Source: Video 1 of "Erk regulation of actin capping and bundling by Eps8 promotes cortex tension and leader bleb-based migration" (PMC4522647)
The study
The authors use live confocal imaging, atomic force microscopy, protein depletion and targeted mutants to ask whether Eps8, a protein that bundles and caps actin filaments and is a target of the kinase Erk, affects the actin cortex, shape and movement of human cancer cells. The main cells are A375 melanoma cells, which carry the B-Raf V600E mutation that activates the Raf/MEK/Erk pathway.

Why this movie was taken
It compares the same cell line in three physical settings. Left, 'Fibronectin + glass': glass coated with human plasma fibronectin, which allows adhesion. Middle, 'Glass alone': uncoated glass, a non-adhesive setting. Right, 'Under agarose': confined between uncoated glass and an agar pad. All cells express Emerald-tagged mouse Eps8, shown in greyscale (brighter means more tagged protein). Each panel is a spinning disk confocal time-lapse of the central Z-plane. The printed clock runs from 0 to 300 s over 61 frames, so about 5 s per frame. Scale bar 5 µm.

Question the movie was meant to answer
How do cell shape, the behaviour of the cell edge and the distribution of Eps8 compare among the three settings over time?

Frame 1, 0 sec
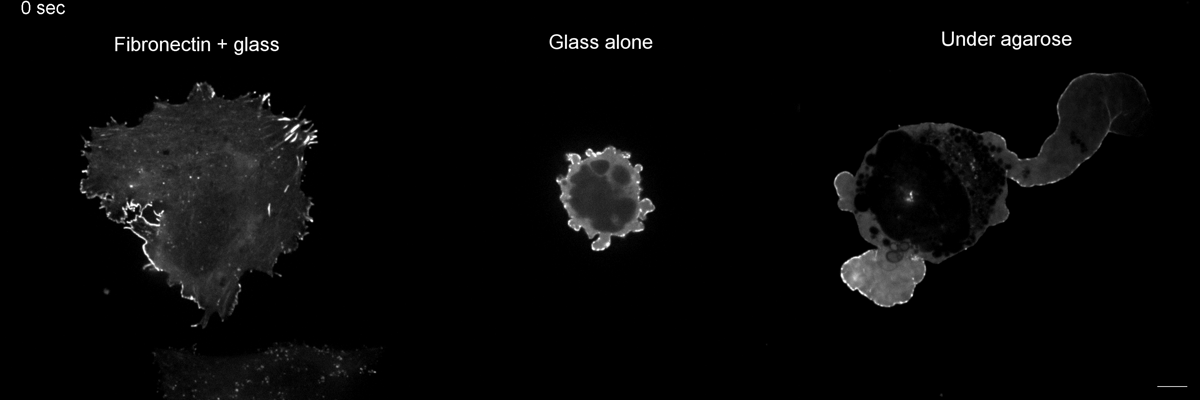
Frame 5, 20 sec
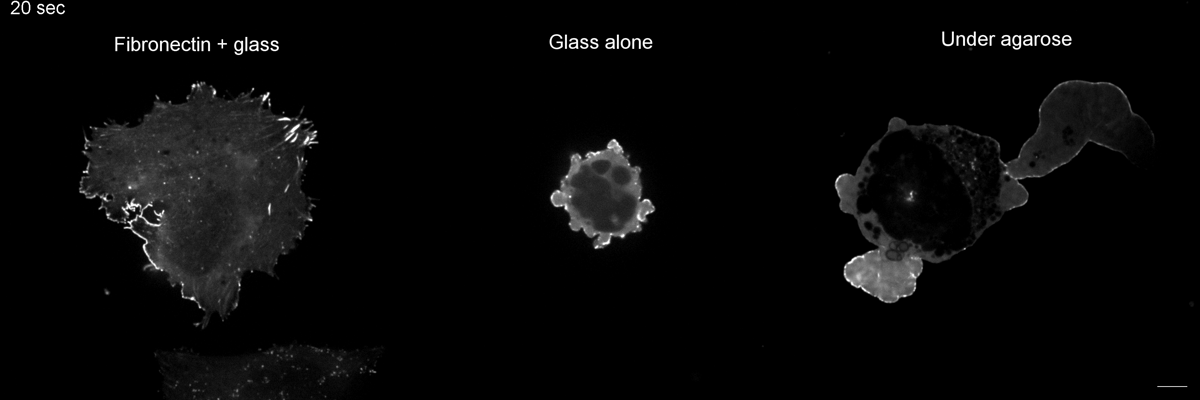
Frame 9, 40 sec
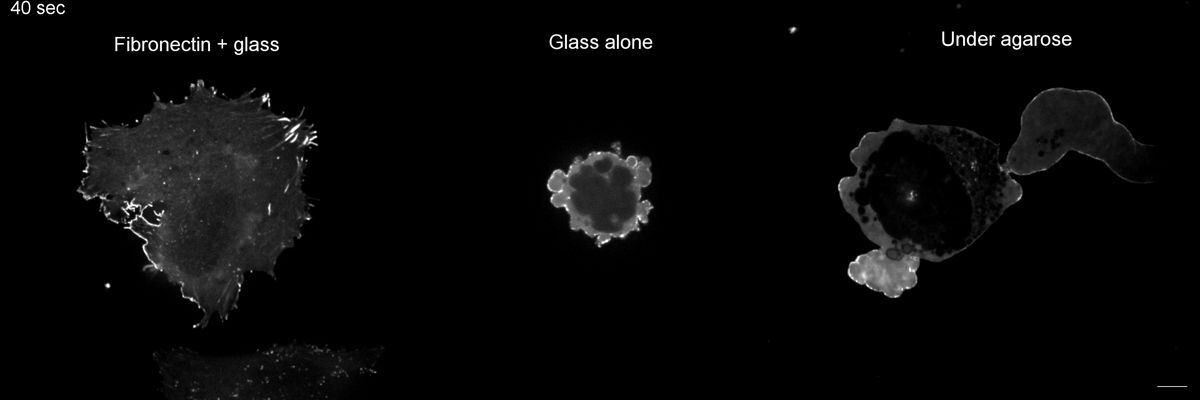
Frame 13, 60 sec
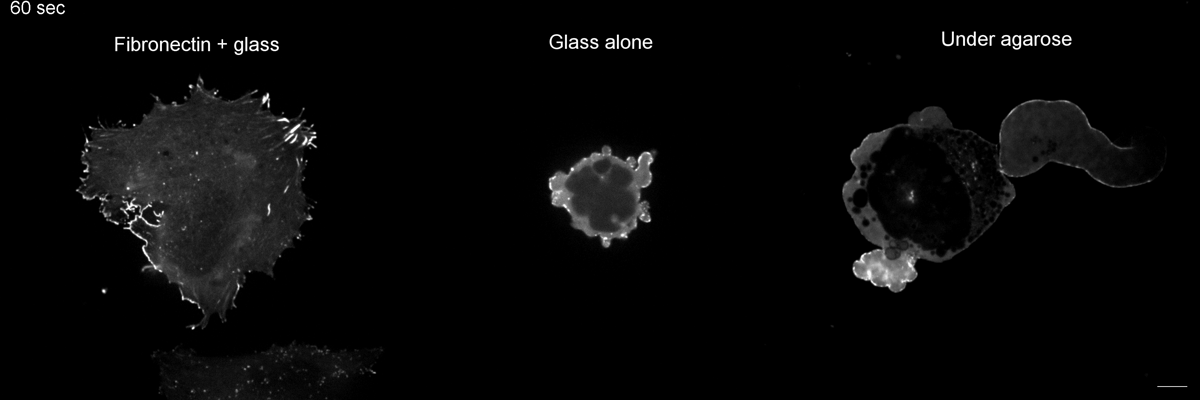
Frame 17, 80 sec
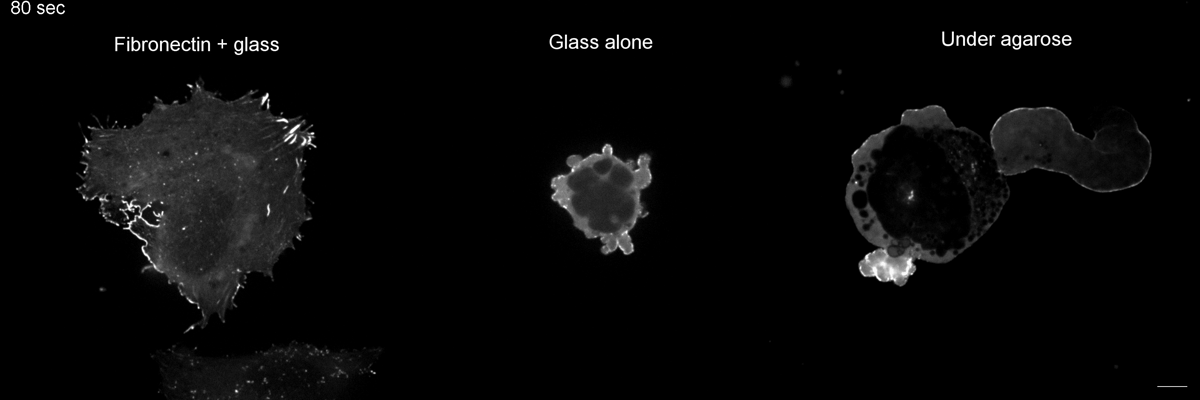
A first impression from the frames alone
The extension's tip steers from side to side, and each turn is kept as a bend that travels back to the neck. Seen: the dim tip points away from and then below the extension's axis (0-60 s), curls to the opposite side (80-125 s), hooks back (135-165 s), heads down again (180-235 s), then turns up and leaves the field. Each turn survives as a bend that slides to the neck with its shape largely intact. Inference: on the scale of a minute the rimmed cortex behaves like a soft solid that records tip direction, and turning may come from one side of the tip gaining cortex before the other. Because the bends move sideways through the gel, a fixed channel carved in the agarose is unlikely. The notes describe the flow and stepwise tip growth but not this possible alternation.

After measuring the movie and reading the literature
Leader bleb tip turns; wall carries bends back
In one confined melanoma cell the growing tip of a giant bleb swung from side to side over about five minutes, and four of four tracked notches in its wall slid back towards the cell body at about 6 to 9 micrometres per minute, two of them with their shape unchanged.

Two tests the steering idea needs are missing or inconclusive: no second cell shows the turning (0 of 2 adequately sampled movies), and the flank difference does not clearly come before the turn. What follows is one bleb of one cell.

A375 cells squeezed under agar make one giant bleb whose cortex flows from tip to neck. The first reader noticed that this bleb's dim tip swings from side to side and that the swings survive as bends.

The pixels bear out the swings. With contrast stretched the tip heads down, curls up and back, runs down again and rises out of the field. Heading goes from about -40 degrees to +110, to -51, to +43. Two cycles do not show a rhythm.

The bends do travel. Four of four wall notches were followed in every frame towards the neck at 6.3 to 9.2 um/min. Two kept their curvature, one sharpened, one flattened, so 'largely intact' is true of half. The cell body is still, and vesicles inside, tracked coarsely, do not ride along. The moving part is therefore the wall. The paper already reports Eps8 and actin flowing from tip to neck; a bend carried on that flow is expected if the tip changes direction and the cortex does not relax within a minute or two. That these notches ride the flow is inferred; 'soft solid' is untested.

The agar-channel argument adds little, since the cell sits in a gap between glass and pad, though crossing outlines speak against a mould.

Steering could be partly tested. Rim brightness differs between flanks and follows turn direction (rho 0.59 to 0.87; 0 of 33 circular shifts matched). The brighter flank is on the inside of the turn, which suggests a tip pivoting on established cortex. Internal ridges behind fresh bulges resemble the actin scars known from blebs. Against this, only about four turns exist, in 5 of 12 settings the turning window centre precedes the asymmetry, heading and rim share pixels, and the inside of a bend may look brighter for geometric reasons.

Videos 2 and 5 are too slow and Video 9 too short to test it. I found no report of bends carried along a leader bleb in the passages and searches made; several source figures stayed unopened. My judgement: a real, measured event, mostly a consequence of known cortical flow, with an open question about tip steering. Two-colour imaging of actin and membrane at tips kept in the field, in many cells, would settle it.

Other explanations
1. Stage drift: excluded; body spot fixed while bends move. Under 2%.
2. Fixed channel in the agar: disfavoured; 30 s outlines cross one another. The cell lies in a gap between glass and pad, so this rival was weak from the start. About 3%.
3. Random choice of the next weak spot at the tip, no alternation rule: fully compatible with about two swings. About 60% for the sequence of turns.
4. Buckling of a long bleb held by friction: would bend existing wall; B and C keep curvature and new bends appear at the tip, but D flattened and A sharpened, so some later wall deformation does occur. About 10%.
5. Obstacles steering the tip: visible debris drifts and is not seen at the turns; unlabelled pad unevenness cannot be seen. About 15%.
6. Optical or display cause for the flank asymmetry (tilted side wall, clipping, shared pixels): not excluded. About 30%.
(Rivals address different parts, so these do not sum to 100.)

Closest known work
Nearest: PMC4522647 (opened, passages), same movie; it reports tip-to-neck cortical flow and the dim tip. Left as new: repeated turning of one tip, bends carried along the wall, brighter inner flank, all in one cell.
PMC4328143 (opened, passages): zebrafish stable-bleb cells, continuous rearward flow with net front assembly; 'invariant' shape, unlike this bending tip.
PMC8253594 (opened, passages): A375-M2 leader blebs, flow from tip to neck, cell-level direction autocorrelation; no within-bleb bends found.
PMC13364714 (opened, passages): leader bleb polarity, sparse actin at a pressure-driven tip; no travelling bends found.
PMC5532237 (opened, passages): Dictyostelium under agarose; blebs favour concave regions and leave an actin scar; no flow-carried bends found.
PMC5010735 (search abstract only): progenitors alternate runs and tumbles; whole-cell steering.

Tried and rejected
Automated centreline and geodesic length: fails at the curl and dim tip. Newly covered area as tip path: mixes growth with sideways sweep. Vesicle tracking: only coarse. First flank test took heading from the rim threshold; repeated with mask-shape heading, three thresholds and circular shifts: association holds, precedence does not. Regular alternation rejected as a conclusion (about two cycles). 'Shape largely intact' narrowed to 2 of 4 notches. No repeat of the turning in 5 other movies. Not run: speckle flow next to notches, two-colour actin and membrane, other cells, gels of other stiffness (no data here).

